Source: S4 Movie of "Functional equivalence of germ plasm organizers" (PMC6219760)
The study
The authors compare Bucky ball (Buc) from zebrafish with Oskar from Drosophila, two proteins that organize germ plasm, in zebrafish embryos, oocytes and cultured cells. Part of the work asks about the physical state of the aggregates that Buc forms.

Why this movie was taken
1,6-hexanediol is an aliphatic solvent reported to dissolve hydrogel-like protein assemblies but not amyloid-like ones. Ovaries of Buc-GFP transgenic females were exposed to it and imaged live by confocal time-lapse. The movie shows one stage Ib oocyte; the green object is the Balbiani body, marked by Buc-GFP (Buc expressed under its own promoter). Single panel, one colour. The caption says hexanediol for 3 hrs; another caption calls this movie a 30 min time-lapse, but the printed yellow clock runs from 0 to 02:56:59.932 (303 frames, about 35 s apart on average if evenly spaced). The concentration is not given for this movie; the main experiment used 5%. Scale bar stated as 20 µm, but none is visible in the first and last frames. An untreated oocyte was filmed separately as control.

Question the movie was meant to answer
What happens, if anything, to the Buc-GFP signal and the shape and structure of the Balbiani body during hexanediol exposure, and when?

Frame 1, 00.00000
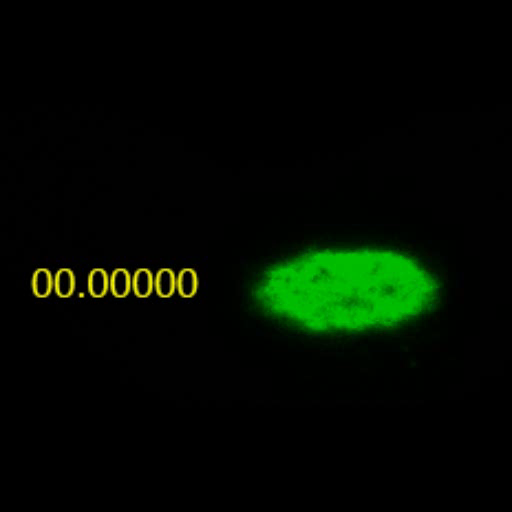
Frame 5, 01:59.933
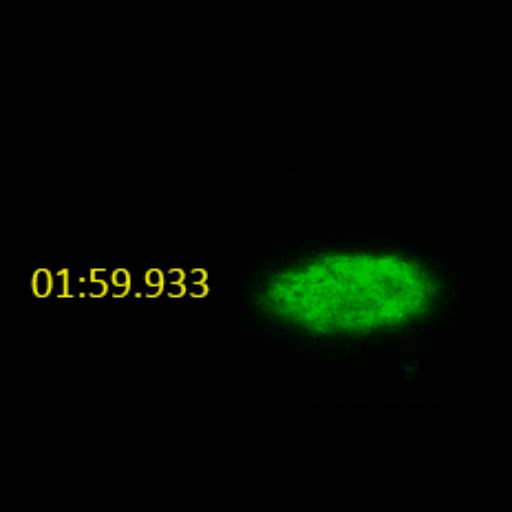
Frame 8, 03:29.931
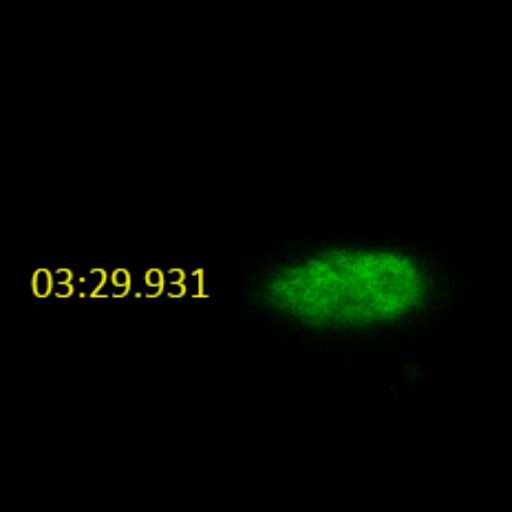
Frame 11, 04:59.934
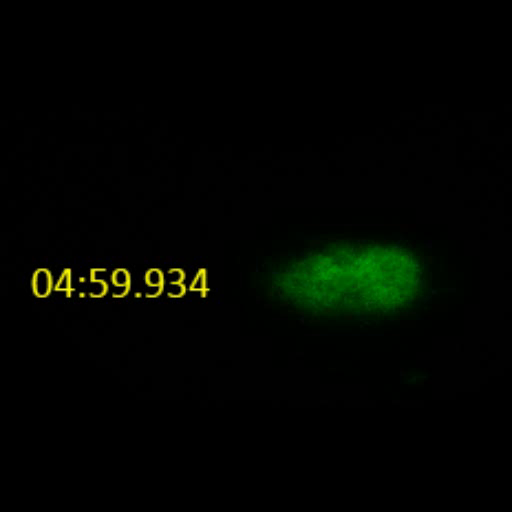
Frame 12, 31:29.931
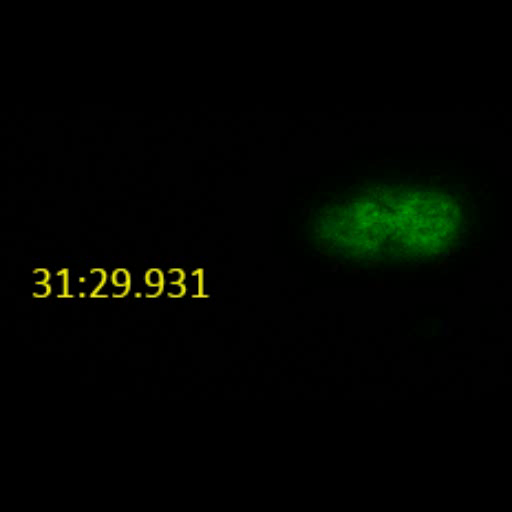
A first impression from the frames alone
A slit that seems to last from minute 2 to minute 47 suggests part of the early Buc-GFP dimming is not focal. Seen: a narrow oblique Buc-poor slit lies near this flank at 01:59, and one of similar place and orientation recurs at 31:29, 34:29, 38:29, 40:59, 42:59 and 47:29. It may correspond to one of the pockets visible at clock zero. Buc around it is much dimmer at 42-47 minutes than at 01:59. Inference: if it is one structure, the section had returned close to its early level, yet local brightness had not. Part of the loss would then be real (release of a loosely bound Buc fraction, or bleaching) or due to changed settings after the gap, not only a section sliding off the widest part. The notes discuss flank indentations but do not use this slit as a depth marker. The slit could extend through depth, which would weaken the argument.

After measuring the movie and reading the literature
Early hexanediol dimming is more than focus drift
In the one fish oocyte filmed, slices of the Balbiani body seen in the first two minutes under hexanediol come back into view about half an hour to an hour later with the same internal pattern but only about half the brightness, so focus drift alone cannot explain the fading.

This rests on one treated oocyte. No unsaturated control, z-stack, second treated time-lapse or instrument metadata exists to test the cause, so what follows is about where the signal went, not why.

The slit is real. It sits near the upper flank, toward the tapered half, in frames 3-5, and the same patch reappears in frames 12-66 after the 26-minute gap, above matches elsewhere in the body. In frames 7-11 it is not clearly above that null, and it survives through many optical sections, so it is a coarse depth gauge.

The whole internal pattern is a better one. Over the first five minutes the section moves from a wide cut to a smaller, waisted cap; after the gap it retraces these sections in reverse. All 11 early frames match a late frame at 0.67-0.75, above the best of 22 flipped frames (0.51-0.61), although the margin is thin for the first two frames and the peaks are broad.

At matched sections, late brightness is 0.43-0.55 of that in the first two minutes, 0.72 at 3.5 minutes and 0.97 at 5 minutes. Unsaturated pixels alone give the same curve, and rim pixels alone run from 0.49 to 1.00. In the late series, 14 of 14 pairs at differing depth stay within 0.91-1.07, while early pairs of similar texture distance differ by 36-63%. Focus drift therefore explains much of the shrinking outline but not most of the local dimming. The close match across the gap makes a lowered gain unlikely as the main cause, and the steady rim over the next 290 frames argues against simple bleaching.

Some results pull the other way. Depth and time run together early on. Fine noise rises at the gap, so acquisition may have changed. Core loss exceeds rim loss only in frames 1-7, is reversed in frame 8, and signal just outside the body falls rather than rises. Release of loosely held Buc and dimming of GFP by the solvent therefore both remain open. Figure 5, dim and perforated at 30 minutes and saturated again after washout, fits either; S4 Figure shows fragments at 10%, which favours release.

The authors already note reduced fluorescence in the first five minutes and a perforated scaffold. The passages read give no focus correction or amount. The finding backs their caption with a missing check; it is not a new phenomenon. A z-stack with an inert reference dye in treated and untreated oocytes, unsaturated and with washout, would settle the cause.

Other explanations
1. Pure focus slide, about 5%. For: explains the shrinking outline; the early and late frames cover the same depths. Against: matched sections return at half brightness; late depth changes cost at most 9%.
2. Gain or laser lowered after the gap, about 5% as main cause. For: the field jumps and relative fine noise rises (0.025 to 0.032). Against: 0.97 (f11/f16) and 1.02 (S2 f12/S4 f12) across the gap; the outer halo is unchanged (4.73, 4.68). A gradual early drift of laser or detector is not excluded; no metadata.
3. Bleaching, about 10%. For: GFP under repeated scanning; no usable control. Against: about half lost within 11 frames and rim brightness nearly constant over the next 290 at the same 30 s spacing; Fig 5C recovers.
4. Core-first loss during the gap on top of a pure slide, about 10%. For: core ratio below rim in f1-7. Against: rim pixels alone give 0.49-0.59 in f1-5 but 1.00 in f11, so the curve is not just core versus surface.
5. GFP dimmed by solvent or pH without Buc leaving, about 30% as cause. For: speed, fixed texture, recovery after washout. Against: the change is not a uniform scaling (contrast, core/rim), though clipping and noise blur this.
6. Swelling, unlikely. Best in-plane scale 1.00 in most matches; 0.96 in some (f1, some f10-11), on a coarse grid.

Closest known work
Nearest: PMC6219760 (opened, source) reports the same dimming and the surviving scaffold; left as new is only the separation of focus from signal loss, an approximate size (about half) and a plateau by about 5 min in one oocyte.
PMC8369800 (opened, passages): time-dependent hexanediol effect in mouse cells, dissolution then aggregation, recovery on withdrawal; other condensates, no depth matching.
PMC10376917 (opened, passages): 5% hexanediol 10 min in yeast, ATP unchanged, pH and GFP-tagged structures examined; abstract says no notable pH change. Bears on the quenching rival, not an oocyte.
PMC7948595 (opened, passages): hexanediol lowers thermal stability of three proteins; no GFP brightness in the passages read.
PMC8607826 (opened, passages): Venus-Buc in zebrafish stage I oocytes, no hexanediol found.
PMC7898662 (abstract only): hexanediol immobilises and condenses chromatin.
The Xenopus Velo1 amyloid paper was searched for but not found; known here only through the source paper's citation.

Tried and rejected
Slit alone as depth gauge: it spans frames 12-66 and many sections, and is not above the null in frames 7-11. Control S3 for bleaching or drift: saturated. S2 as a repeat: same recording, same intensities. Release seen outside the body: the ring 10-30 px outside falls from 6.8 (f4) to 3.2 (f64); mostly blur, and background is clipped to zero, so dispersed Buc is neither shown nor excluded. Contrast rise as proof of selective release: fine noise rises too. Core-first loss as a general pattern: holds in f1-7 only, reversed in f8, flat in f9-10. Direct differencing of S2 and S4: the S2 field is shifted. Literature searches found no depth-corrected hexanediol measurement of a Balbiani body; open papers only.

